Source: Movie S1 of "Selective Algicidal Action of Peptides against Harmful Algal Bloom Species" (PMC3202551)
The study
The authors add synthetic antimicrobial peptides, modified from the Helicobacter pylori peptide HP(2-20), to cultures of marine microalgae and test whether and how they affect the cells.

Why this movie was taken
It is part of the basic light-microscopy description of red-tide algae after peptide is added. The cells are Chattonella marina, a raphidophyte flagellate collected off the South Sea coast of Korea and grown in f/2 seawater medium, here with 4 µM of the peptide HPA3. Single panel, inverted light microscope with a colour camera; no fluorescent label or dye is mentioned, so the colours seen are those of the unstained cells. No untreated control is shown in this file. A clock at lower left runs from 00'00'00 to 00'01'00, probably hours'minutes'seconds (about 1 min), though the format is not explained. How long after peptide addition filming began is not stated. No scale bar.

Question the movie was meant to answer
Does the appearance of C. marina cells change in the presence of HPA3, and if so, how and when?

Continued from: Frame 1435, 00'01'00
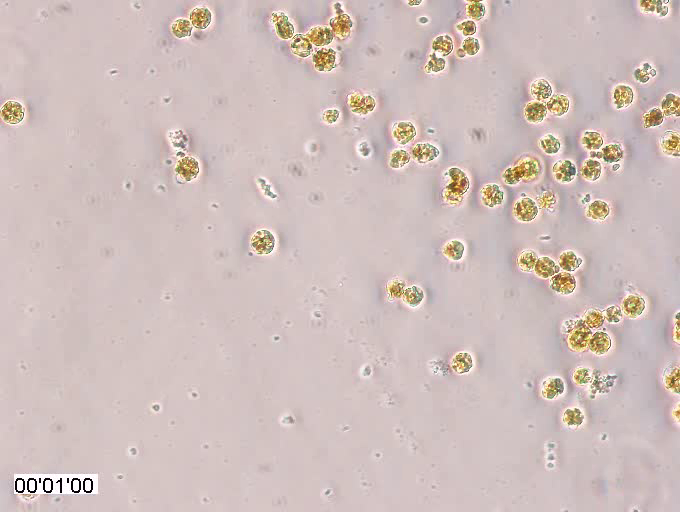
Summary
*Chattonella marina* has no rigid wall, so its plasma membrane and cortex hold its shape and volume. The cells do not swim at any point, and most are already rounded and compact at 0 s. They then swell fast: total pigmented area is about 30% above its starting value by 4 s and about 55–60% above by 9–13 s, so cells are on average roughly a quarter wider, and their plastids stand apart. Free particles look unchanged through the first 6 s, so this is not a focus effect; a refocus between 7 and 9 s only sharpens the plastids. From about 13 s almost the whole population slowly shrinks and its plastids pack together again, levelling off near 50 s at about a third more area than at the start. Ions and water entering through a leaky membrane, followed by loss of larger solutes, is the likeliest explanation, but neither is measured. Plastids keep their pigment. No cell explodes, but one collapses into a ragged tuft. The movie therefore catches a rapid swelling and a slow partial shrinkage, but not the loss of swimming.

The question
The movie answers this in part. *C. marina* clearly changes appearance in the presence of HPA3: compact, fairly smooth cells at 0 s become wider and lumpy with separated plastids by 4 s, almost all are affected by 9 s, and they then contract slowly into rounded, immobile cells by 50–60 s. Neighbours start up to several seconds apart. The isolated oval cell left of the lower-right granular material shows this well, rounding and enlarging within 4 s and gaining a clear zone around its plastids that later shrinks. These times take the clock as counting seconds; time since peptide addition is unknown. Without an untreated control, HPA3 cannot be separated from handling or osmotic stress. The frames fit membrane damage but do not measure permeability or death.

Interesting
1. Nearly all cells shrink after swelling, the population losing about 15% of its peak area by 60 s. Membranes may have opened enough to release larger solutes and relieve the osmotic pull. Active recovery after a brief dilution of the seawater is the main alternative, though motility does not return. I am confident of the shrinkage, much less of its cause. An impermeant dye, osmolytes of graded size and a peptide-free addition would separate these.

2. The ragged cell below the overlapping central pair began as a compact partner, turned pale and lobed within a few seconds, had a clear vesicle beside it by 11 s and contracted to a tight tuft between about 21 and 28 s. It suggests quiet collapse without a burst. In the companion movie, with the related peptide HPA3NT3, a single cell instead leaks at one point and then disintegrates into a cohesive mass within about a minute. Membrane and chlorophyll labels would show whether the tuft's plastids are still enclosed.

3. Local bulges can deflate. The upper-right cell of the four-cell group pushes out plastids on one side from about 6 to 9 s, then rounds up again by about 36 s, leaving one attached body. Falling internal pressure explains this without repair; a membrane-resealing assay would test it.

